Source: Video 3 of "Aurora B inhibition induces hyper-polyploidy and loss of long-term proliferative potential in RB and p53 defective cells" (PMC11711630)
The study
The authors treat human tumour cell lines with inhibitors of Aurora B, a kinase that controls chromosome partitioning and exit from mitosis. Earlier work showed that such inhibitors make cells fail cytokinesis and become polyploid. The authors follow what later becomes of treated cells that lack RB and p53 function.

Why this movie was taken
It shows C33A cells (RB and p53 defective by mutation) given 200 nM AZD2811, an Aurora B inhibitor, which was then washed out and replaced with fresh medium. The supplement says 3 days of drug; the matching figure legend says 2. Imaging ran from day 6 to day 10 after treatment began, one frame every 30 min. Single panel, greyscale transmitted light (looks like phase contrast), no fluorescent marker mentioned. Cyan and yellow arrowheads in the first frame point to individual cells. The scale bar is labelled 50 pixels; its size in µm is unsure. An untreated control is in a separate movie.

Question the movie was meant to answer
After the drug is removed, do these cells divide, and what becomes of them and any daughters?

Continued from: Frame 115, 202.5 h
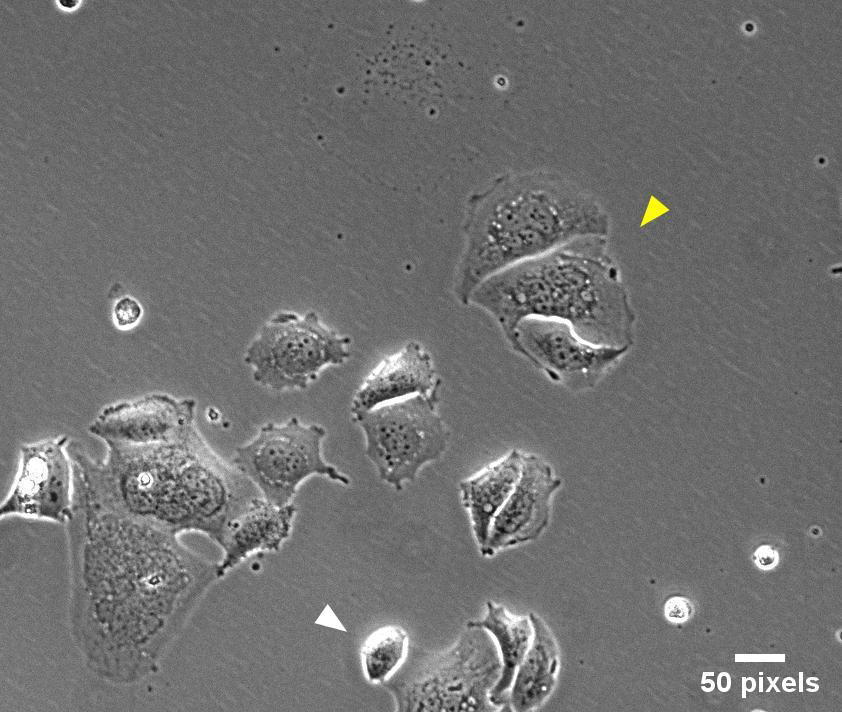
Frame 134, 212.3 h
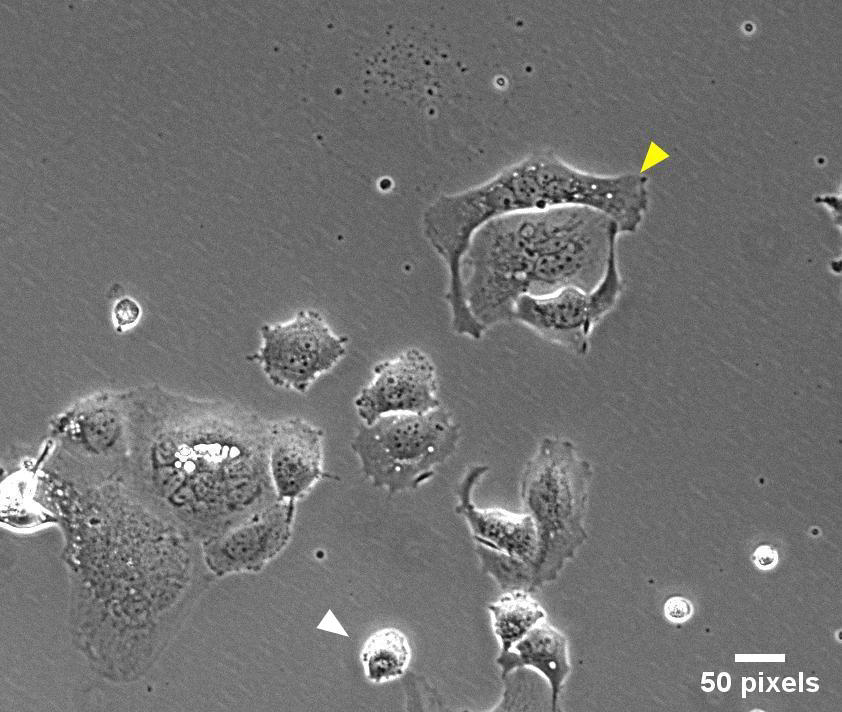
No cell visibly divides over these ten hours; the descendants mostly survive in interphase, carrying abnormal nuclei. The second marked cell's three descendants crawl around one another, the upper one stretching into a crescent around its broad relative, whose crowded nucleus-like compartments persist. Repeated lamella withdrawal and re-extension suggests vigorous motility rather than mitotic rounding.

The multinucleate cell re-spreads after its unequal split, and bright vacuoles cluster over its nuclear region from 209.2 h, probably from stress or swollen endosomes. Both small products stay alive and flatten. The lower one now shows an oval nucleus-like region, weakening my suspicion that it lacked a full nucleus.

The lower marked cell rounds further and grows granular, with bright vacuoles. About 14 h compact without dividing makes ordinary mitosis unlikely; early death is more probable, though prolonged mitotic arrest remains possible. The vacuolated cell at the left-hand edge also contracts into a refractile, tethered mass by 212.3 h, either rounding or dying. The broad cell near the lower edge mostly withdraws from view, its fate unknown.

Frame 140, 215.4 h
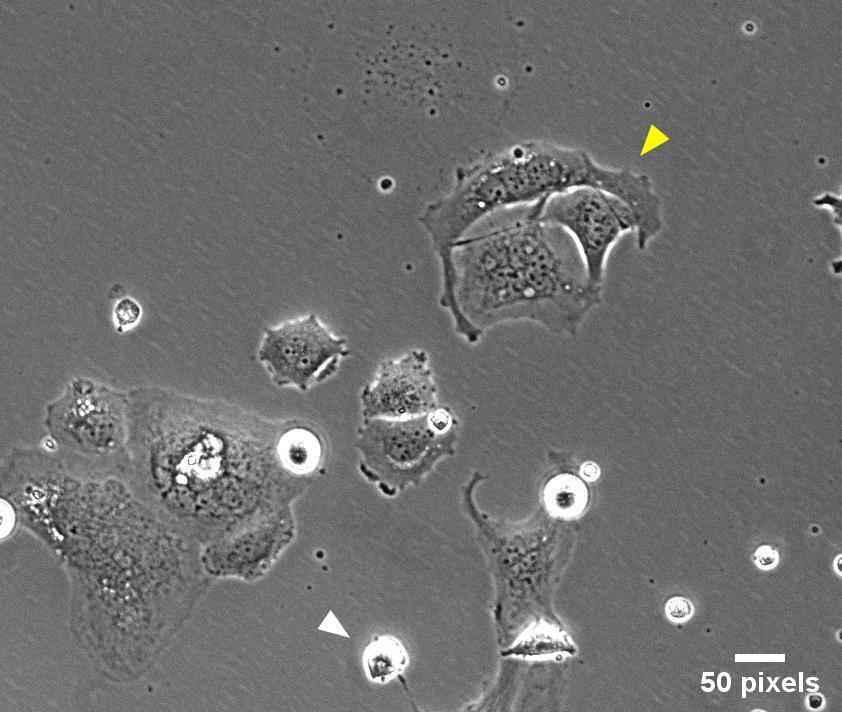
Two cells round up after the long quiet stretch. The elongated cell in the lower group is still attached and spread at 214.3 h and a smooth sphere around dark central material by 214.8 h, so it has probably entered mitosis. A small cell from the original cluster, which had crept up against the multinucleate cell, thickens from about 210 h and becomes a similar sphere around compact dark material by 215.4 h. Both are probably before anaphase; their partitioning is untested. The multinucleate cell's own two small products do neither: both stay flat, one on each side of it.

The contracted left-edge cell becomes a smooth, vacuole-filled sphere by 213.8 h as it partly leaves view; mitosis and detachment are both possible.

In the lowest pair, one cell rounds at 213.3 h and is absent by 213.8 h, probably detached, while its neighbour thickens into a refractile wedge.

The second marked cell's smallest descendant crawls around its broad sister to the opposite side, drawing out a thin tail; it remains vigorous. The lower marked cell stays compact with a trailing fibre, now about 17 h, still favouring early death over ordinary mitosis.

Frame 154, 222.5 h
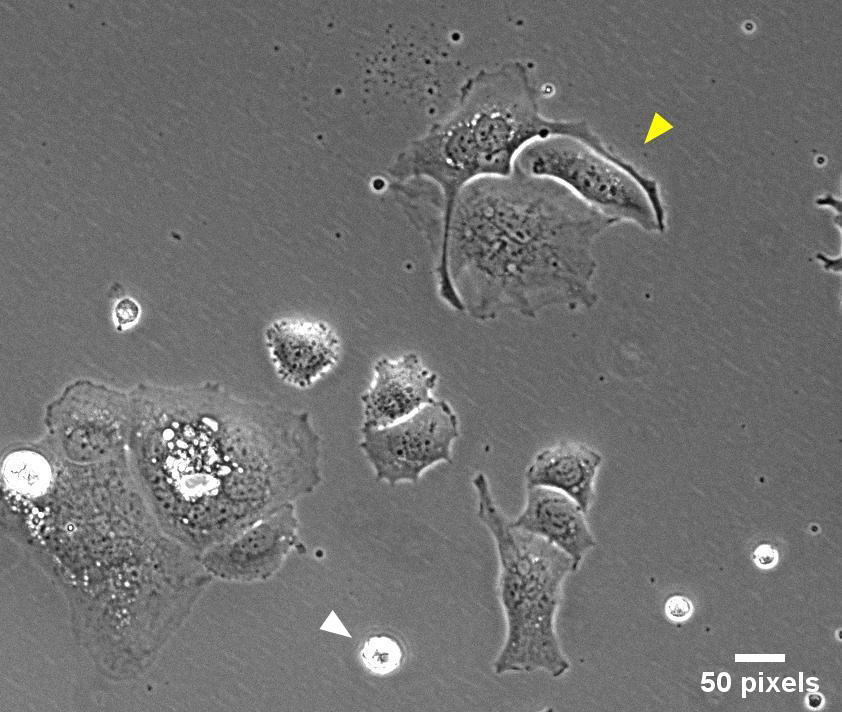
The elongated cell in the lower group completes the neatest division of this stretch. The sphere becomes two, each with dark central chromatin, by 216.4 h, and by 217.9 h two flattening cells; by 222.5 h each has one oval, nucleolated nucleus. Bipolar partition is thus still possible this late, though chromosome balance is unseen.

The small clustered cell that had rounded beside the multinucleate cell is still a sphere at 215.9 h and gone by 216.4 h without daughters, probably detached while mitotic. Rounding weakens adhesion, so loss here need not mean it was already dying. The multinucleate cell stays attached between its two flat products while its vacuoles enlarge and multiply, perhaps swollen endosomes or lysosomes.

The left-edge cell is still a sphere after about 9 h, full of vacuoles and without visible daughters, so arrest or death fits better than ordinary mitosis. The lower marked cell loses its tether and remains round after 24 h, with the same two possibilities. The refractile wedge rounds by 216.9 h, then disappears by 220.0 h, probably detached. The second marked cell's descendants remain motile and undivided.

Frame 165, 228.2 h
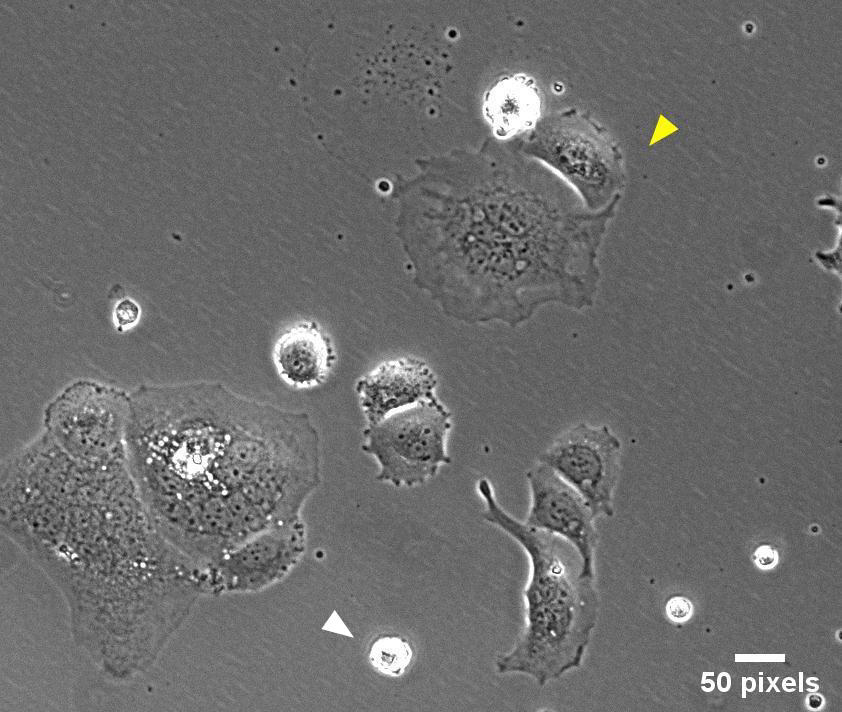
The second marked cell's lineage enters mitosis again. The uppermost of its three descendants, probably the one whose furrow regressed about 38 h ago, draws in its long tail by 224.6 h while still spread with several nucleus-like compartments. It becomes a sphere around dark central chromatin by 227.2 h. A failed division therefore did not stop it cycling, consistent with absent p53 and RB control. By 228.2 h it shows small marginal blebs and less compact dark material, which could mean anaphase onset, disordered exit or early death; no furrow is visible. Its broad relative spreads into the vacated space.

The left-edge sphere is gone by 223.6 h without visible daughters, probably detached, favouring death over ordinary mitosis. The multinucleate cell's vacuoles shrink and scatter, so that swelling seems partly reversible. The isolated central cell slowly thickens and rounds, from stress, weakening adhesion or mitotic entry. The lower marked cell stays round after about 30 h, while the lower group's recent daughters remain healthy-looking and spread.

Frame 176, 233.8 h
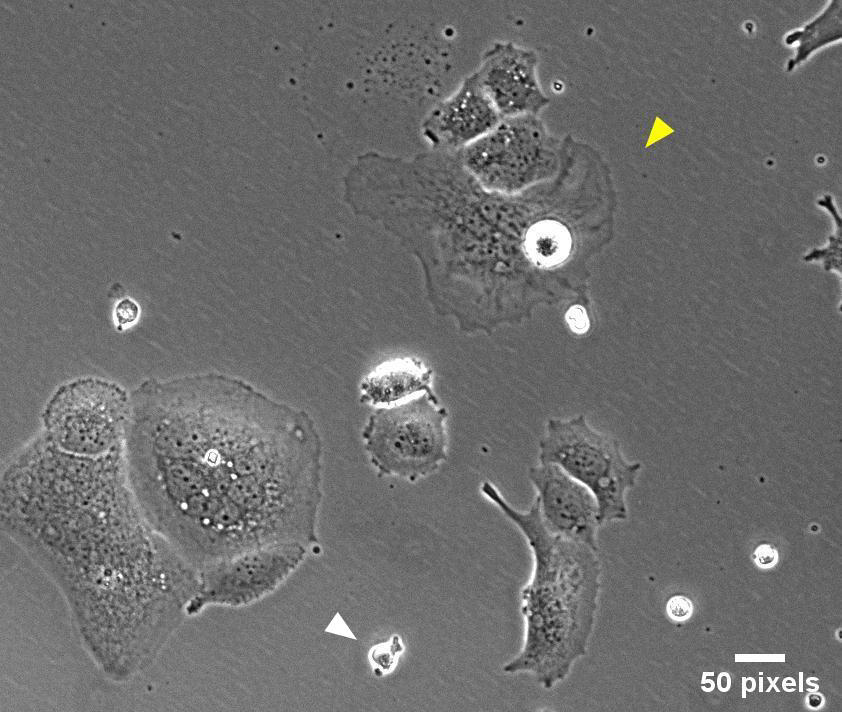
The second marked cell's lineage shows two outcomes of multipolar mitosis. The uppermost descendant was exiting mitosis rather than dying: it has a spreading part and a rounded body by 230.2 h, two spreading parts around that body by 231.3 h, and three flat, bounded cells by 233.8 h. This fits a tripolar division in which all furrows held, probably driven by extra centrosomes, so each daughter may carry a random, reduced chromosome set.

The smallest descendant is a sphere with dark chromatin by 229.2 h and three-lobed by 230.2 h, but by 231.8 h most lobes have merged. At 233.8 h it is still a sphere, with a small refractile body nearby, probably a shed lobe; failed partition or death could follow.

The lower marked cell bursts into blebs and fragments at 231.3–231.8 h, leaving a shrunken remnant. This establishes death, probably apoptotic, after about 33 h compact; prior mitotic arrest remains unproven. The isolated central cell rounds fully and disappears by 232.8 h, probably detached.

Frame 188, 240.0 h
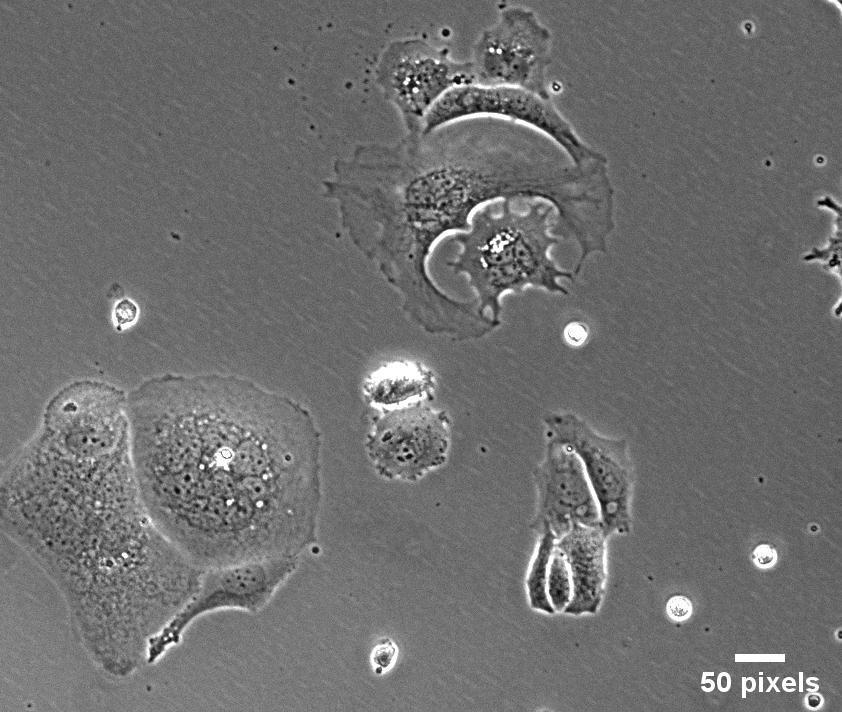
The second marked cell's smallest descendant survives its prolonged mitosis, but its main body fails to divide. After its lobes merged it stays a sphere around compact dark material until 239.0 h, starts to re-attach at 239.5 h, and by 240.0 h is one spread, vacuolated cell with nucleus-like compartments, so it was not dying. Only the small shed lobe separated, and that stays round and refractile. The cell was rounded for about ten hours, unlike the brief mitoses earlier. Mitotic slippage after a checkpoint delay is possible, but the lobes formed about an hour after rounding, so failed multipolar partition followed by slow re-adhesion is just as likely.

The large elongated cell of the lower group partitions quickly instead. It is a tethered, rounded cell with condensed chromatin at 236.9 h, a sphere at 237.4 h, a multilobed cluster with several dark masses at 237.9 h, and three bounded, unequal cells by 240.0 h. A spindle with three or more poles probably drove this; a fourth rounded lobe with its own dark content at 239.0 h is gone by 239.5 h, probably reabsorbed.

All three of the uppermost descendant's daughters survive, one stretching into a crescent. By day 10, division, failed partition and death therefore coexist, with abnormal nuclei in some survivors.

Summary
Aurora B normally couples chromosome attachment to checkpoint control and cytokinesis. Inhibiting it yields polyploid cells, probably with extra centrosomes, and C33A cells lack the p53 and RB that would arrest them. In this movie, days after washout, enlarged cells keep entering mitosis. Small cells divide in two at 148.1 h and 156.3 h, so cytokinesis works again. The second marked cell forms three rounded bodies at 150.2–150.7 h, but two fuse back, giving two daughters. One of these fails to divide at 188.7–190.7 h, and the other splits unequally by 196.4 h. The marked giant rounds at 165.6 h, is three-lobed at 168.1 h and is one sheet again by 170.2 h; it blebs at 187.1 h and is lost by 189.2 h. The lower marked cell is four-lobed at 176.9 h and re-fuses. The left-hand multinucleate cell splits into three by 202.5 h. A quiet stretch follows, then renewed mitoses, including three-way divisions completed by 233.8 h and 240.0 h. The lower marked cell fragments at about 231.5 h.

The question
The movie answers this partly. Cells clearly do divide after drug removal: 148.1, 150.7, 156.3, 163.5, 192.8 and 216.4 h show two-way division, and 202.5, 233.8 and 240.0 h show apparent three-way division. Many daughters survive; all three from 233.8 h are still attached at 240.0 h, and the second marked cell's lineage persists for four days. Other cells fail to partition (170.2, 177.9, 183.5, 184.6, 190.7, 240.0 h), detach, or die (231.3–231.8 h). In the first 45 h of the separate untreated movie, cells stay small, mostly divide in two and build compact colonies without such giants, although one also stays rounded for about 14 h. A second treated field builds a large colony of small cells around persistent giants, so this one field gives no reliable frequencies. Nuclear content, chromosome balance and long-term proliferation cannot be judged without DNA labelling, and several cells leave view or detach with fate unknown.

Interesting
Multipolar exits often make more lobes than daughters: three to two (150.2, 190.2 h), three to one (168.1 h), four to one (176.9 h), four to three (239.0 h). They recur down the second marked cell's lineage, but the grandchild of its cleanly dividing neighbour also splits three ways (240.0 h). Inherited extra centrosomes could explain this; I am moderately confident. Live imaging with centrin and H2B reporters would test it, with centrinone used to lower centrosome number.

Time spent rounded varies greatly between relatives, from about an hour to roughly ten hours before re-spreading undivided (229–239 h). That cell was lobed within an hour or so, so slow re-adhesion after an early failed exit competes with checkpoint delay and slippage. A cyclin B1 reporter, with and without an MPS1 inhibitor, would separate these.

Unequal splitting yields small, durable cells: both minor products of the multinucleate cell remain spread about 38 h later, each with one nucleus-like region, and neither is seen to divide. This could be partial ploidy reduction; survival is well supported, reduced ploidy is not. Tracking H2B intensity, then single-cell sequencing and clonal outgrowth, would show whether such cells found lasting clones.

